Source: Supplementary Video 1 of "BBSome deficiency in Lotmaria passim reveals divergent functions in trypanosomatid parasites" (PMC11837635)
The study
The authors examine what the BBSome, a protein complex known for its role in ciliary transport, does in L. passim, a single-celled flagellated parasite of the honey bee gut. They tag or disrupt BBSome subunit genes (LpBBS1, LpBBS2) and compare the parasites with wild type in culture and in bees.

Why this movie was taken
It is the wild-type film in a set of three motility films; the other two show LpBBS2-deficient parasites and LpBBS2-deficient parasites carrying LpBBS2 on a plasmid. Wild-type parasites were inoculated at 10^4 cells/mL and filmed after 3 days of culture at 30 °C (early stationary phase). It is a single panel of many parasites in transmitted light; no fluorescent marker is described for it, and the exact contrast method is not stated. Images were captured every second for 1 min; the file has 55 frames. No clock or scale bar is visible in the frames seen. Individual parasites were tracked with TrackMate to measure total distance moved.

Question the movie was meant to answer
How, and how far, do individual wild-type parasites move in culture over about one minute?

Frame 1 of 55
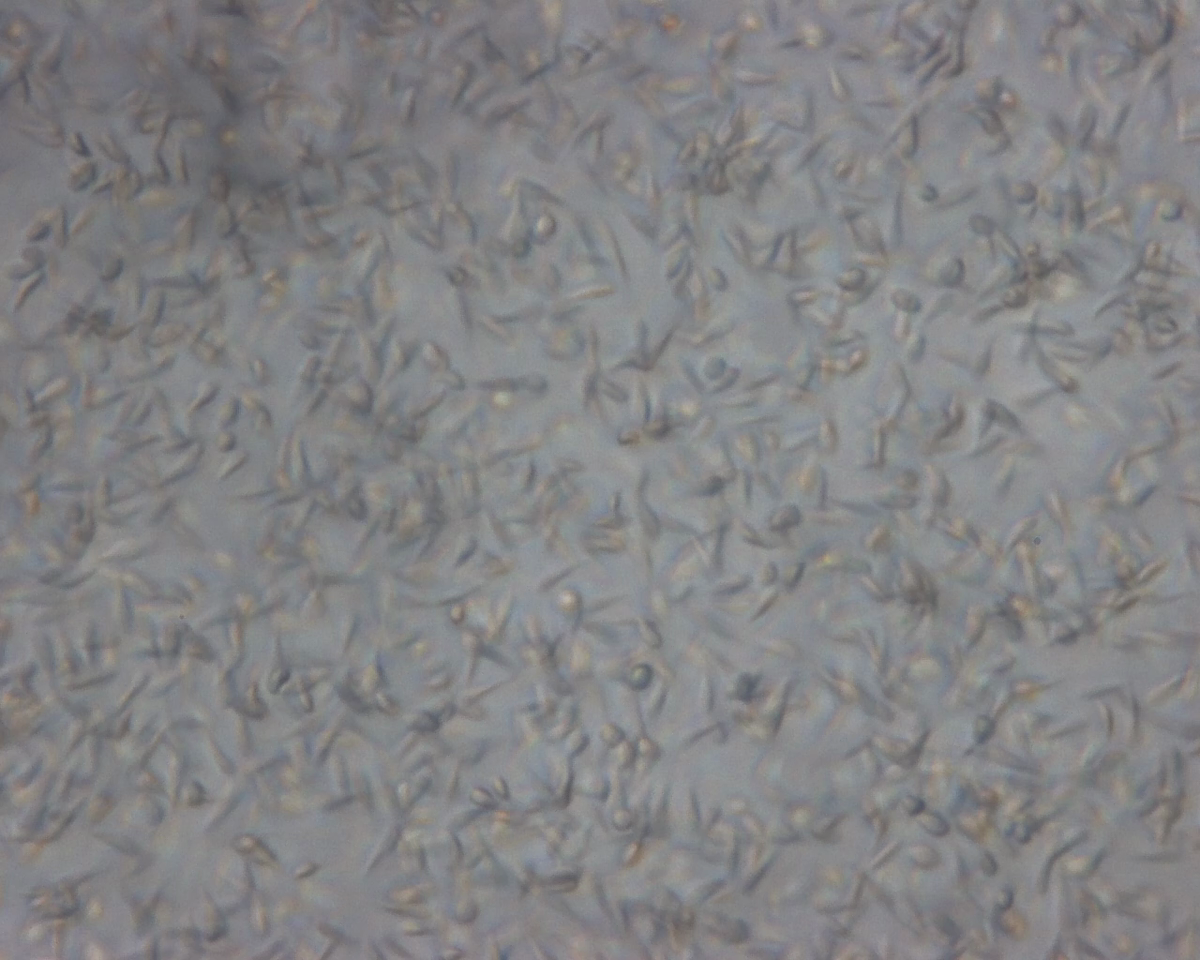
These are wild-type *Lotmaria passim*, single-celled parasites that each normally swim with one flagellum emerging from the anterior end. In related trypanosomatids, dynein motors bend the flagellum's axoneme, with the paraflagellar rod alongside it; waves running from tip to base pull the cell along flagellum-first, while waves from base to tip tend to turn it. The BBSome works with intraflagellar transport to sort membrane proteins in and out of cilia and flagella. Its loss need not stop swimming: *Leishmania major* without BBS1 builds a normal flagellum and shows no apparent motility defect (PMC3916885), so an effect in *L. passim* cannot be assumed. This film sets the baseline, with the BBSome intact, for how far single cells travel in a minute.

After three days the culture has grown from a sparse inoculum into a dense population, consistent with early stationary phase. Most cells are slender and spindle-shaped, as expected of promastigotes, and point in all directions, so nothing is visibly aligning them. Fewer are rounded or pear-shaped; these may be shorter forms, dividing or ageing cells, or slender cells seen end-on. Some cells gather in small clumps, possibly the rosettes known from stationary *L. passim* cultures, in which flagella point to the centre (PMC10939215), though overlap at different depths could look the same. Flagella are mostly too thin to resolve here, and one frame cannot tell swimmers from stationary cells; displacement between frames will have to show that.

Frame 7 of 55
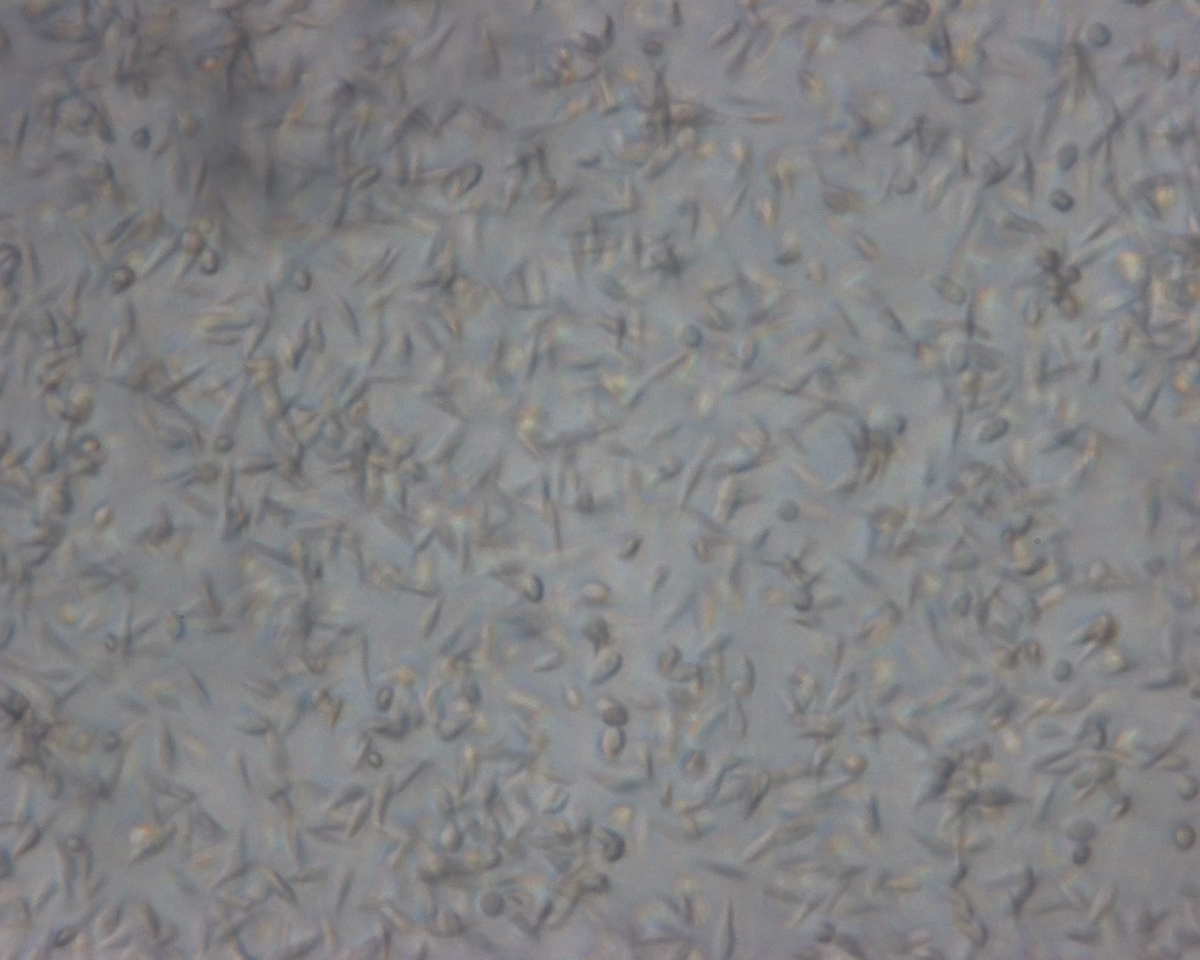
Most of these wild-type parasites are probably swimming, and fast enough to outrun the one-second sampling. Over about six seconds, nearly every slender cell has left its place and new neighbours fill it, and few can be matched with confidence even from one second to the next. The exceptions tell us most about the cause: a rounded cell above the middle and another just right of it can be picked up in most frames within about one to two of their own widths of their first positions. A moving stage or a strong current would have carried them too, so the turnover of slender cells is more likely their own swimming, although some flow and cells leaving the focal plane may contribute.

Known promastigotes such as *Leishmania mexicana* beat the flagellum about 20 times per second and average about 18 µm per second (PMC8238501), roughly a body length or more between these frames, so beats and reversals would be missed here. Cell density and the mix of orientations stay similar, so the population shows no net gathering or shared heading. A clump in the upper middle seems to linger for several seconds, perhaps because attached cells pull against one another, but passing cells blur its identity.

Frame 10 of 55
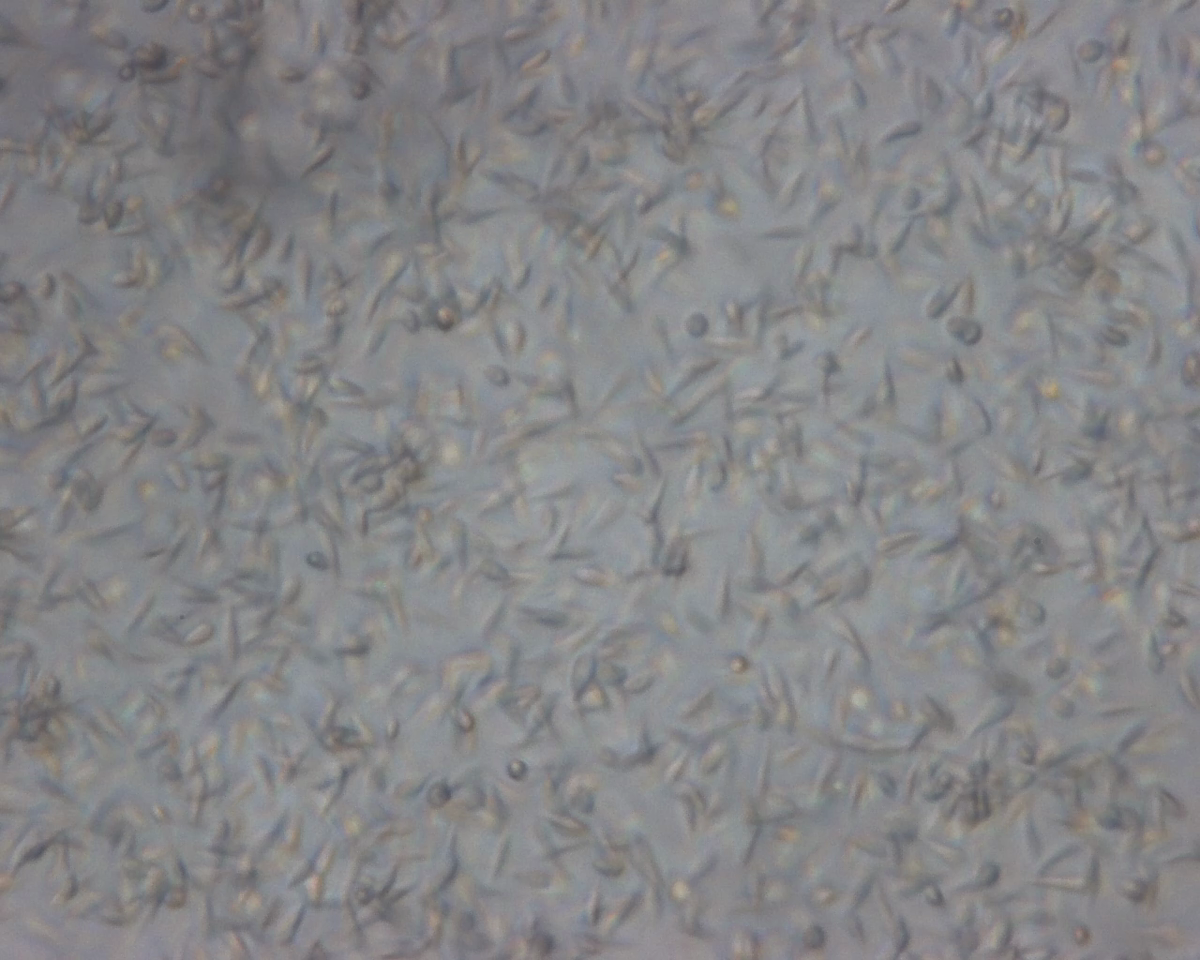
The culture now divides into fast swimmers and a few parasites that barely travel. Over about three seconds, most slender cells again cannot be followed from one second to the next, so their flagella are probably still driving rapid swimming. The rounded cell above the middle of the field, however, stays within about its own width throughout, the one just right of the middle does so for at least two seconds, and others hold position for at least a second. These still cells argue against stage shift or strong bulk flow as the reason the slender cells vanish.

Clumps in the upper middle, at the left edge and at lower right also linger with cells splayed around them, which strengthens the idea that some are real attachments, possibly rosettes. Their cells may beat without making net progress because they pull in different directions. The rounded cells may have short or inactive flagella, or may be stuck to the glass; these frames cannot say which. Either way, wild-type distance is likely to vary widely between cells.

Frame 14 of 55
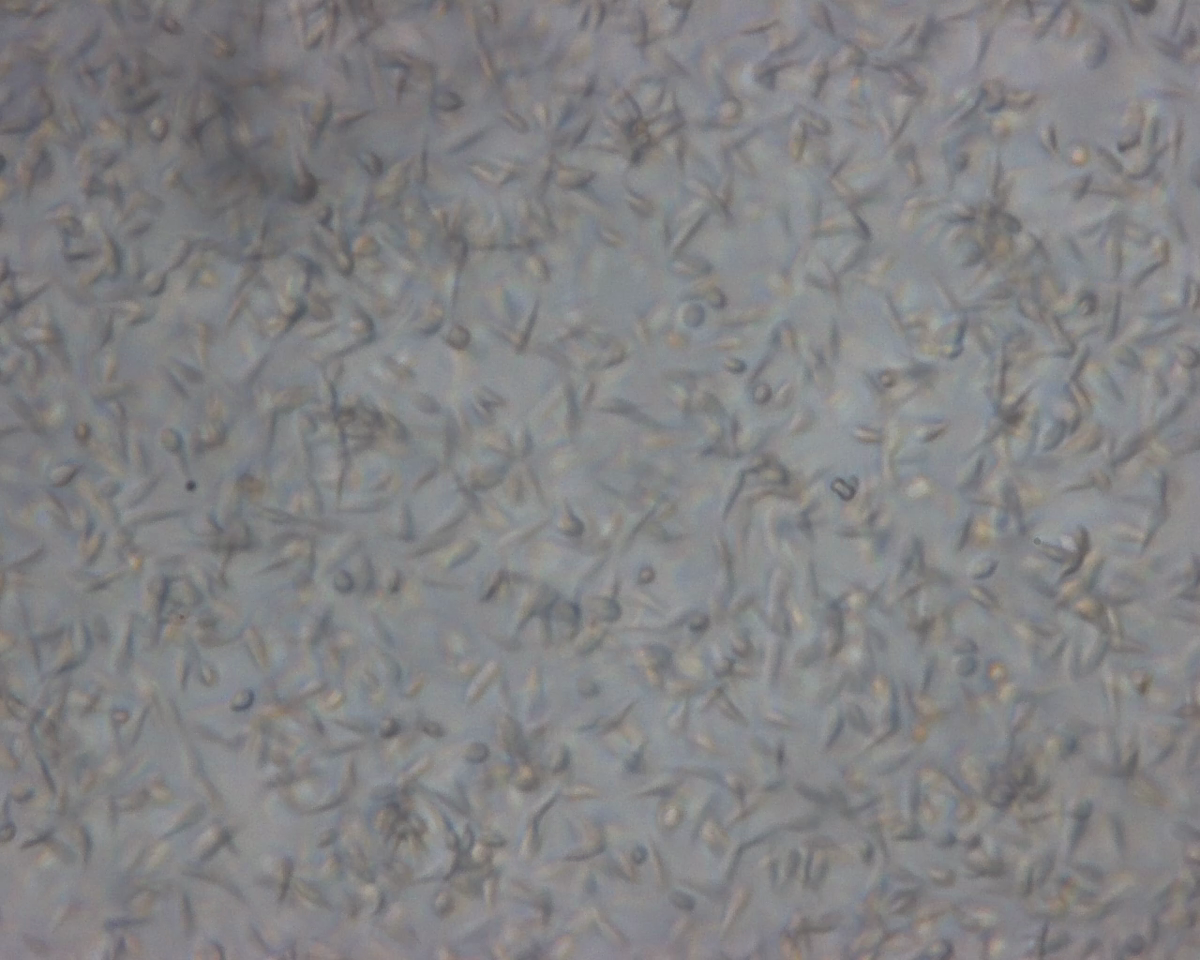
Several clumps now look like real groups of attached parasites, because they outlast the passing swimmers. Over about four seconds, those in the upper right, left of centre and lower right can each be followed with fair confidence, with slender cells still radiating from a dark core. The upper-right group covers about two to three cell lengths in three same-direction steps that shrink, then stops, while the lower-right one wanders back and forth by about a cell length per second, so a shared current alone cannot explain their motion. The members' flagella probably still beat but largely cancel one another, leaving slow wander with short runs when one side wins. In *L. passim*, wild-type rosettes have their flagella directed toward the centre, and a mutant with impaired flagella fails to form them (PMC10939215); the junctions are not resolved here.

Single slender cells again change places within each second, so their swimming shows no obvious slowing. The rounded cell above the middle still stays within about its own width, though it becomes paler at the end, probably by leaving focus. Attachment, as well as flagellar activity, may therefore limit how far a wild-type parasite travels.

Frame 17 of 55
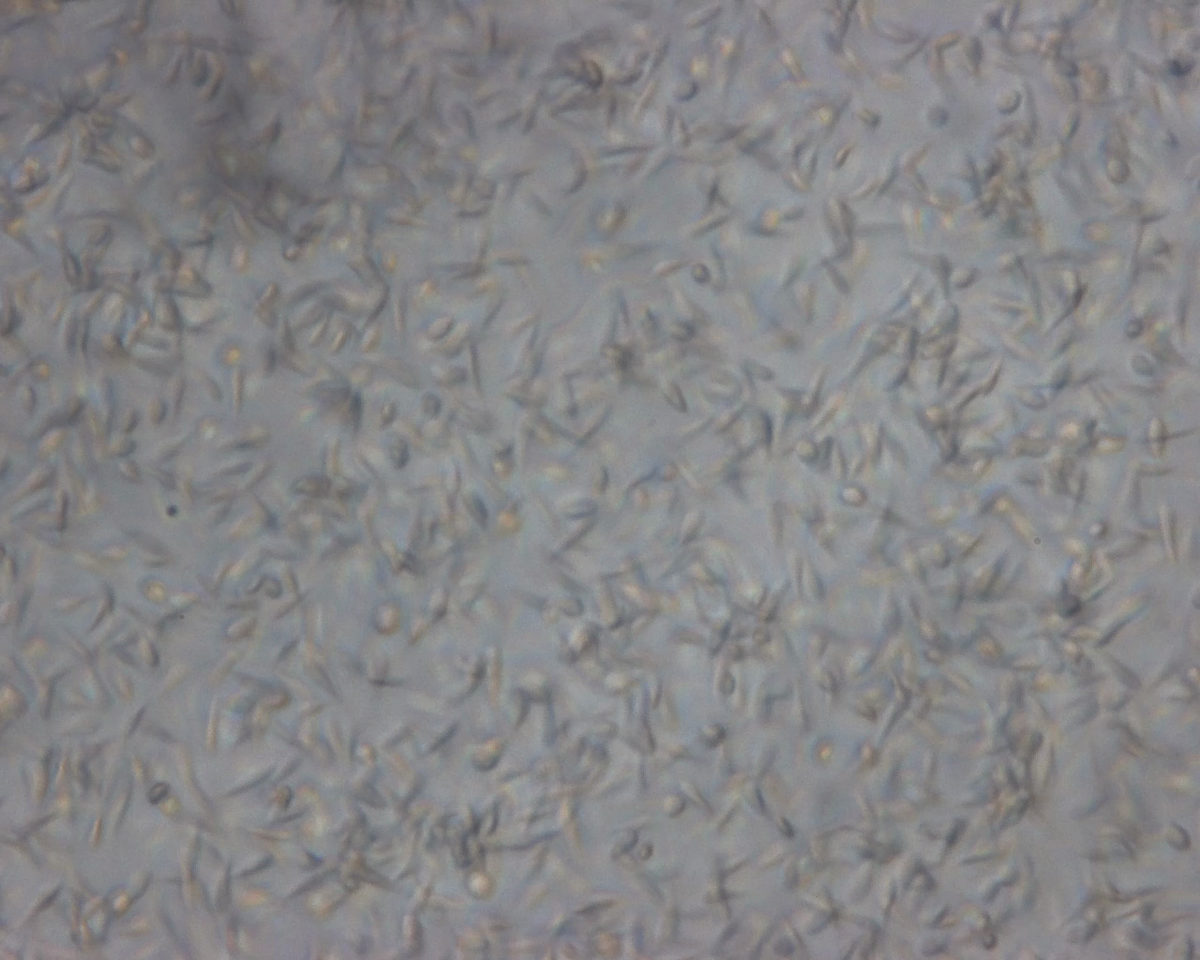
Attachment keeps holding some parasites in place while their free neighbours swim past. Over about three seconds, the groups at upper right and lower right stay within roughly one cell length, while the upper-middle group drifts toward the top edge. Their different paths again argue against one current carrying them all. Flagella in each group probably pull against one another, with any imbalance moving the whole cluster.

A small, dark, round body at left, perhaps debris or a dead cell, offers a rough comparison for passive motion. It is about a quarter as wide as a slender cell is long, shifts by up to about one cell length each second and changes direction. Brownian motion alone would probably move a body this size much less, so jostling by swimmers or the fluid they stir is likelier. Slender cells still cannot be matched between seconds, so their displacements are probably larger and self-powered. The rounded cell above the middle shifts by no more than about its own width per second for two more seconds while it pales, then can no longer be recognised; it probably sank out of focus rather than swam off.

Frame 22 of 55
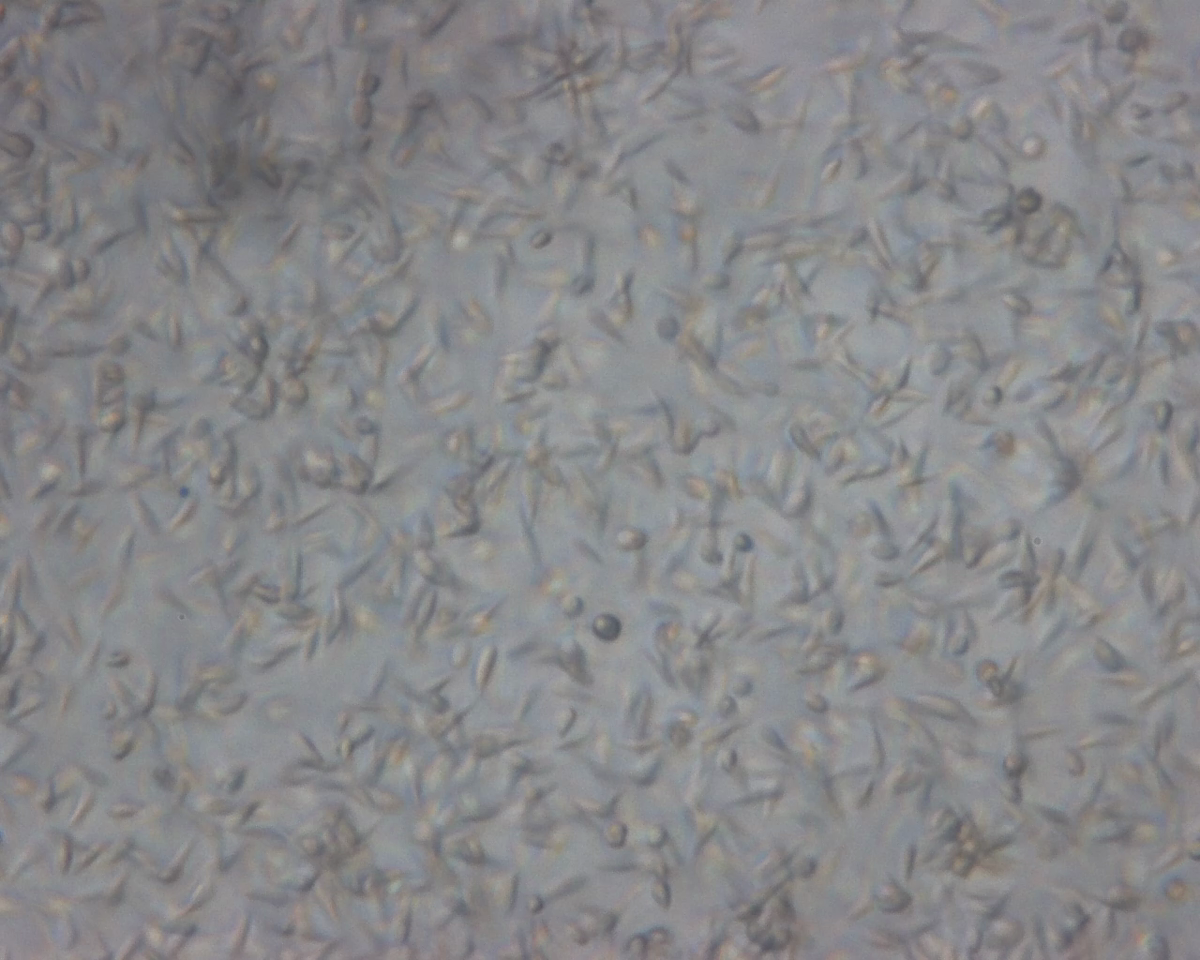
The attached groups are behaving like tethered assemblies, whose net movement stays small while free parasites are replaced around them every second. Over about five seconds, the lower-right group drifts slowly, by about one to two cell lengths, then slows. The upper-right group also remains close to its earlier place. The upper-middle group, which I described as drifting toward the top edge, does not leave: it hovers there and now shows slender cells radiating from a common centre, strengthening the rosette reading. Flagella pulling in different directions would explain this wandering without sustained progress.

A large, dark, rounded cell just below the middle comes into clear view late in the interval and shifts by less than its own width over the last second. It probably entered the focal plane rather than rounded up there. It may be an ageing, dividing or weakly motile cell. Free slender cells still cannot be matched between seconds, so their swimming shows no obvious slowing.

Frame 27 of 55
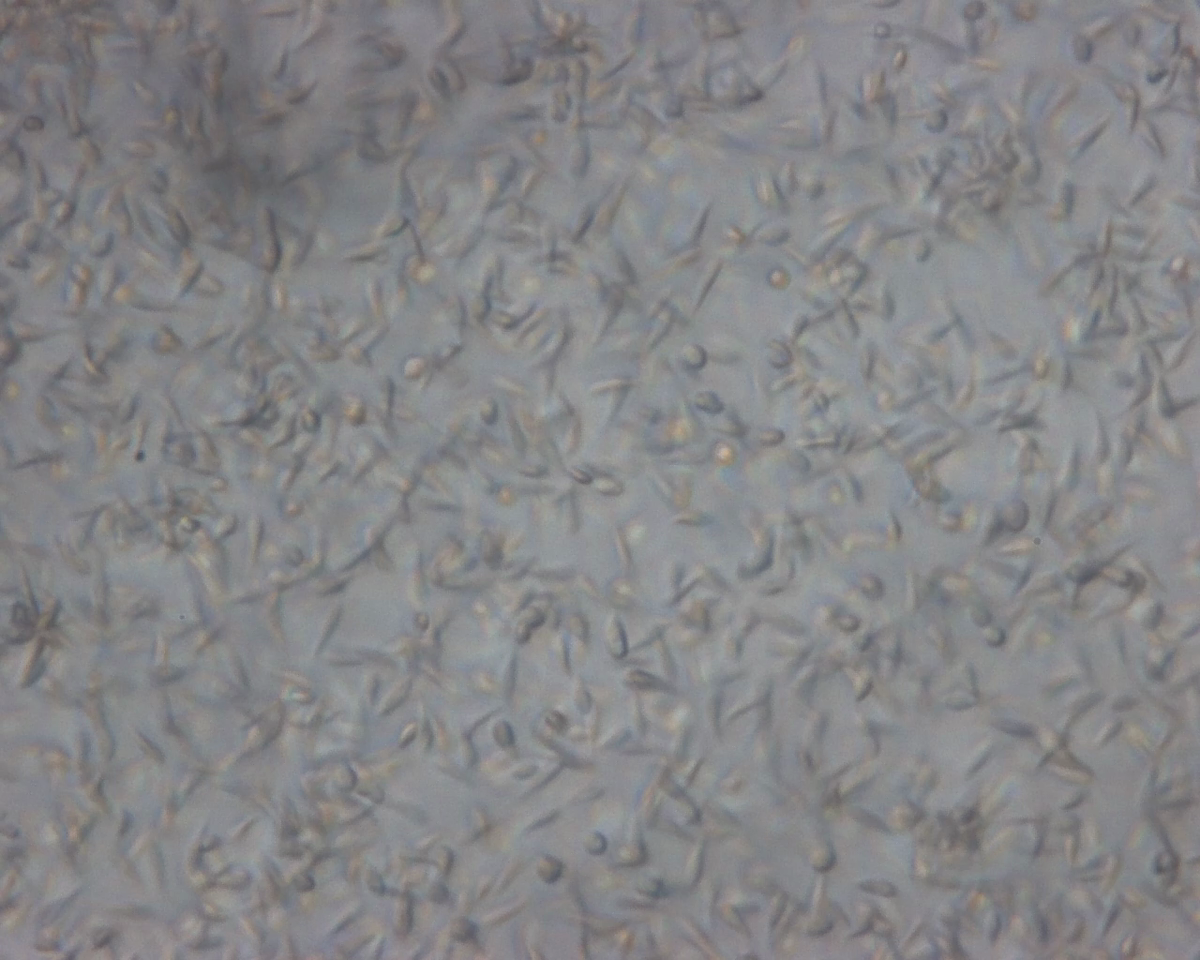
Attachment still separates slow parasites from fast ones. Over about five seconds, the upper-middle, upper-right and lower-right groups remain recognisable, and the upper-right one creeps about a cell length toward the top. Near the right edge, slender cells splay from a common centre for the last second or so. They may be another rosette, but one that drifted or turned into focus is as likely as newly joined cells, since no joining is visible.

The large rounded cell below the middle is gone within a second, so my suggestion that it was weakly motile rested on too brief a view. It may have swum, been carried, or left focus.

The small dark body at left moves little at first, then probably more than a cell length over the last two seconds. If it is passive, swimmers stirring the fluid add to measured distances. Free slender cells still cannot be matched between seconds, so rapid flagellar swimming probably continues without obvious slowing.

